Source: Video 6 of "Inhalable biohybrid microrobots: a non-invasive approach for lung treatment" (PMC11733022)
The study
The authors use the single-celled green alga Micromonas pusilla (strain CCMP 1545; body about 1.2 µm, with one flagellum) as a swimming drug carrier, the "algae robot". They turn a suspension of the algae into an aerosol with a jet nebulizer and test how the algae behave afterwards, in vitro and in mouse lungs.

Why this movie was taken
It belongs to the tests of swimming after nebulization, done before the mouse work. Algae are in simulated lung fluid at 37 °C, and the movie gives representative 2-s tracking at 0, 1 and 2 h after nebulization. The segments follow one another, with the time printed at the top. The view is grey and looks like brightfield (the channel is not stated for this movie); no fluorescent marker is mentioned. The red line with an arrowhead is drawn on and appears to be the tracked path. Whether the same alga is followed at all three times is not stated, nor is the playback speed. Scale bar 10 µm.

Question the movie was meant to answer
How do the algae swim at body temperature at different times after nebulization?

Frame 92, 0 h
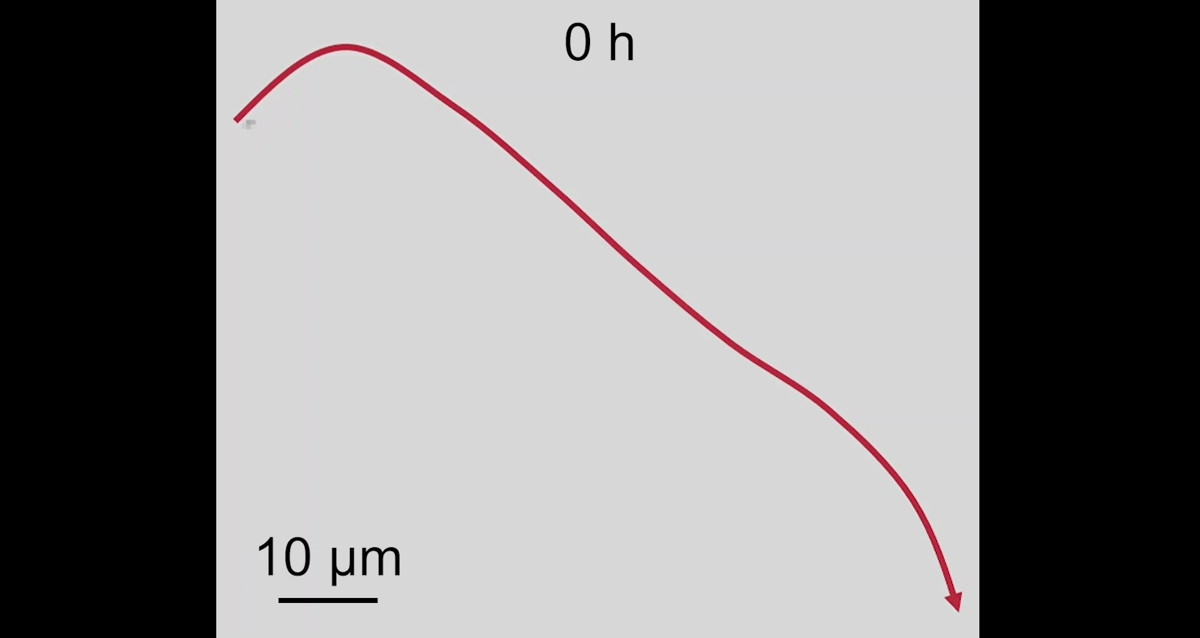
The swimmer is a single *Micromonas pusilla* cell, a marine green alga whose roughly 1.2 µm body carries a chloroplast, one mitochondrion and one flagellum, without a cell wall. Other work on this species showed that the central microtubule pair rotates inside the flagellum and turns its thin, hair-like tip, which drives the cell. At this size viscosity dominates, so the alga advances only while its motors consume ATP. Nebulization could shear off the flagellum or tear the membrane, and 37 °C is well above the roughly 21 °C at which this strain is usually cultured [PMC4815162], which could slowly impair its motors, membrane or energy supply. The 0, 1 and 2 h segments test whether swimming survives both.

At 0 h the alga, a speck about 1 µm across with its flagellum unresolved, swims the whole marked path, about 98 µm in the stated 2 s. It averages near 50 µm/s, or 40 body lengths per second, and never pauses where it can be followed. Brownian motion would carry such a cell only a couple of micrometres. It also steers: the heading swings through about 90° in the first half second, then by some 45° more near the end, with little change of speed. Steady drift would not bend a path so sharply, so the cell very probably has a working flagellum just after nebulization, although no neighbour is visible to check local flow. It fades in mid-path, partly behind the drawn line and probably also by leaving focus, so its true speed may be slightly higher.

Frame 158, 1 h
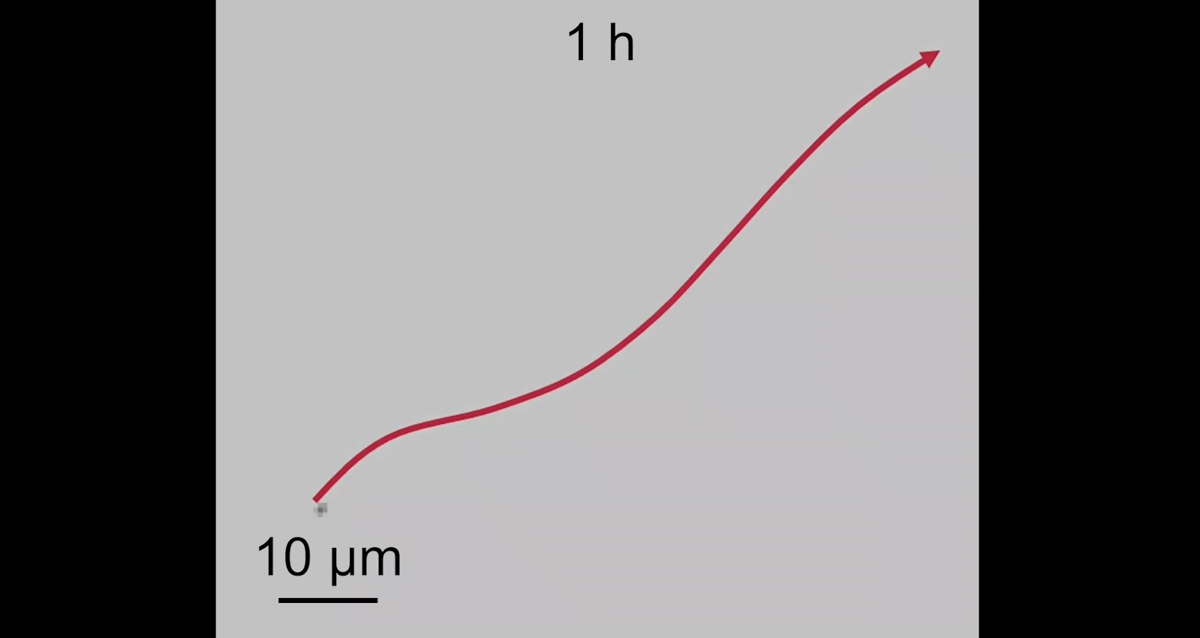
An alga in this suspension very probably still has a working flagellum after an hour at 37 °C. The cell swims its whole marked path, about 80 µm against roughly 98 µm at 0 h. Over the stated 2 s its mean speed is about 40 µm/s against 50, still over 30 body lengths per second. It holds roughly 37 to 45 µm/s throughout, with no stall or progressive slowing. Diffusion cannot explain that distance, so the cell is probably still making ATP and its membrane is sound enough to hold the ions and nucleotides its motors need.

The one-fifth drop could be early heat stress on motor proteins or mitochondria, but with one track per time, possibly from different cells, ordinary variation explains it equally well. The alga bends its course gently both ways, by about 35° at most, without sharp reversals, so steering shows no obvious fault. No second cell is visible to test for drift, although the repeated bends at steady speed fit self-propulsion better than uniform flow.

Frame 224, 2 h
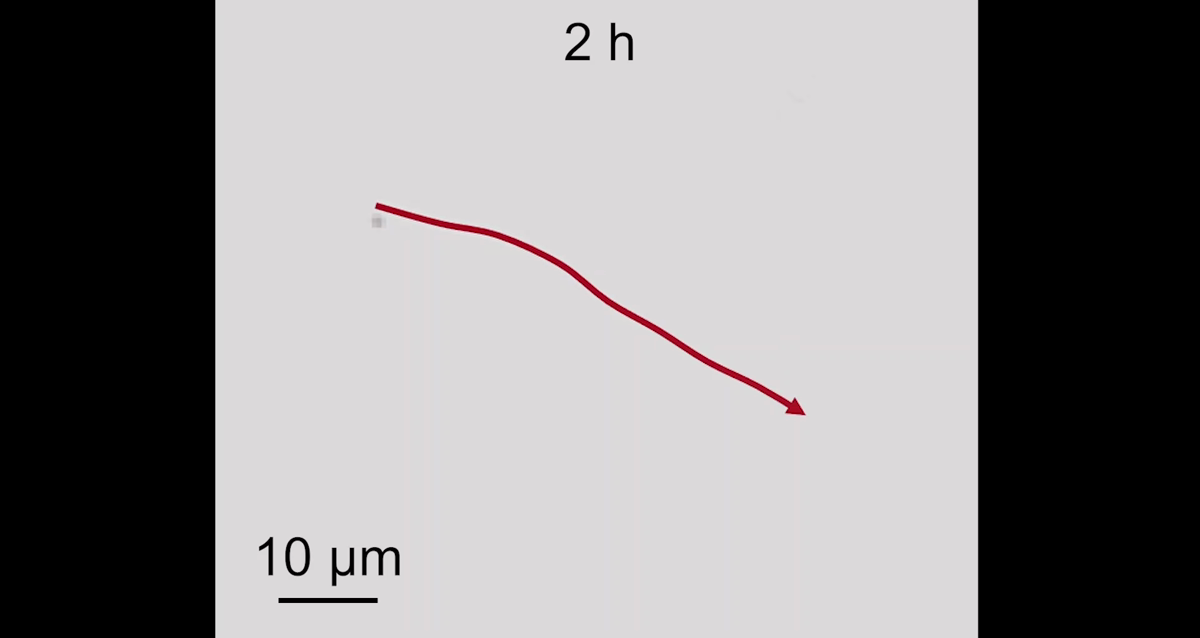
Algae still swim after two hours at 37 °C, and the tracked one swims more slowly than those before it. It covers its whole marked path, about 48 µm, against roughly 80 µm at 1 h and 98 µm at 0 h. Over the stated 2 s its mean speed is about 25 µm/s, still some 20 body lengths per second. Where viscosity dominates, half the 0 h speed in the same fluid takes only about a quarter of the propulsive power.

The path stays nearly straight, so the cell covers less ground by moving more slowly rather than by turning more. A bare body this small would lose its heading within about a second, so a flagellum is probably still attached.

A second, fainter speck, probably another alga outside the focal plane, crosses the field at the same time. Its course lies about 85° from that of the tracked cell, and it covers some 57 µm at about 35 µm/s before leaving the field. Two neighbours moving steadily in such different directions argue strongly against shared drift and for self-propulsion. The second is faster than the tracked cell, so speeds at 2 h vary between cells. Gradual heat damage or falling ATP remains plausible, but single tracks cannot separate it from that variation.

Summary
*Micromonas pusilla* swims with one flagellum, driven by ATP-consuming motors. Because viscosity dominates at about 1 µm, sustained travel needs continuous energy and a membrane sound enough to hold ATP and ions. In other work on this species, rotation of the central microtubule pair turned the flagellar tip. Nebulization could break the flagellum or membrane at once; 37 °C could then weaken the cell gradually.

The tracked alga swims its marked path from end to end in each segment: about 98 µm at 0 h, 80 µm at 1 h and 48 µm at 2 h. Over the stated 2 s, these give mean speeds near 50, 40 and 25 µm/s, fairly steady within each segment. Such distances far exceed diffusion. At 0 h the cell turns through about 90° within half a second at nearly constant speed. At 2 h a second, fainter alga crosses the field at about 35 µm/s on a course some 85° away. Both observations argue against drift, so a flagellum probably still works in each tracked cell. Motility survives nebulization and may then weaken, perhaps as heat affects motors or energy supply. Neither flagellum nor damage is visible.

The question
The movie answers partly. At body temperature the algae swim immediately after nebulization and still swim at 2 h, the tracked cell at about half the initial speed. At 1 h the path is one-fifth shorter than at 0 h. The tracked cells make net progress at every time.

One representative track per time, possibly from different cells, cannot establish a population decline or the fraction still motile, and the second alga at 2 h is faster than the tracked one. Each segment holds about as many frames as 2 s of ordinary 30-frame video, which fits real-time playback. The paper's Video 8, of drug-nanoparticle-loaded algae in the same fluid at 37 °C, shows many cells. There, the median half-second speed falls from about 48 µm/s at 0 h to 17 µm/s at 2 h; tracked half-second stretches slower than 5 µm/s rise from about 2% to 40%, and the faster ones fall from about 49 to 32 µm/s. This supports a real decline, but the cargo differs and stationary cells are easier to follow. The un-nebulized samples in the movies checked are at 22 °C, so the slowing cannot be assigned to heat, nebulization or simulated lung fluid.

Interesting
First, the 0 h alga turns more than the later tracked cells: net distance over path length is about 0.89, against 0.97 and 0.98. Stressed cells might reorient less, but loaded algae in Video 8 still make hooks and loops at 2 h, which weakens this. Confidence is very low; turning rates from many tracks, with and without a light cue, would test it.

Second, the drawn 2 h path carries slight undulations roughly 10 µm apart, suggestive of helical swimming. The cell's own positions show no clear matching rhythm, only sideways scatter of about 0.25 µm, so hand drawing is the likelier source. High-speed three-dimensional tracking of the body and flagellum would settle it.

Third, the apparent speed loss is larger in the second hour, about 40% against 20%. If real, the population decline in Video 8 may combine slower swimmers with cells that stop or stick. Heat damage might accumulate until ATP supply or motors fail. Confidence in the acceleration is low with three tracks. Compare nebulized and un-nebulized populations at 37 °C and their culture temperature, measure ATP and membrane integrity, then cool them to see whether speed recovers.

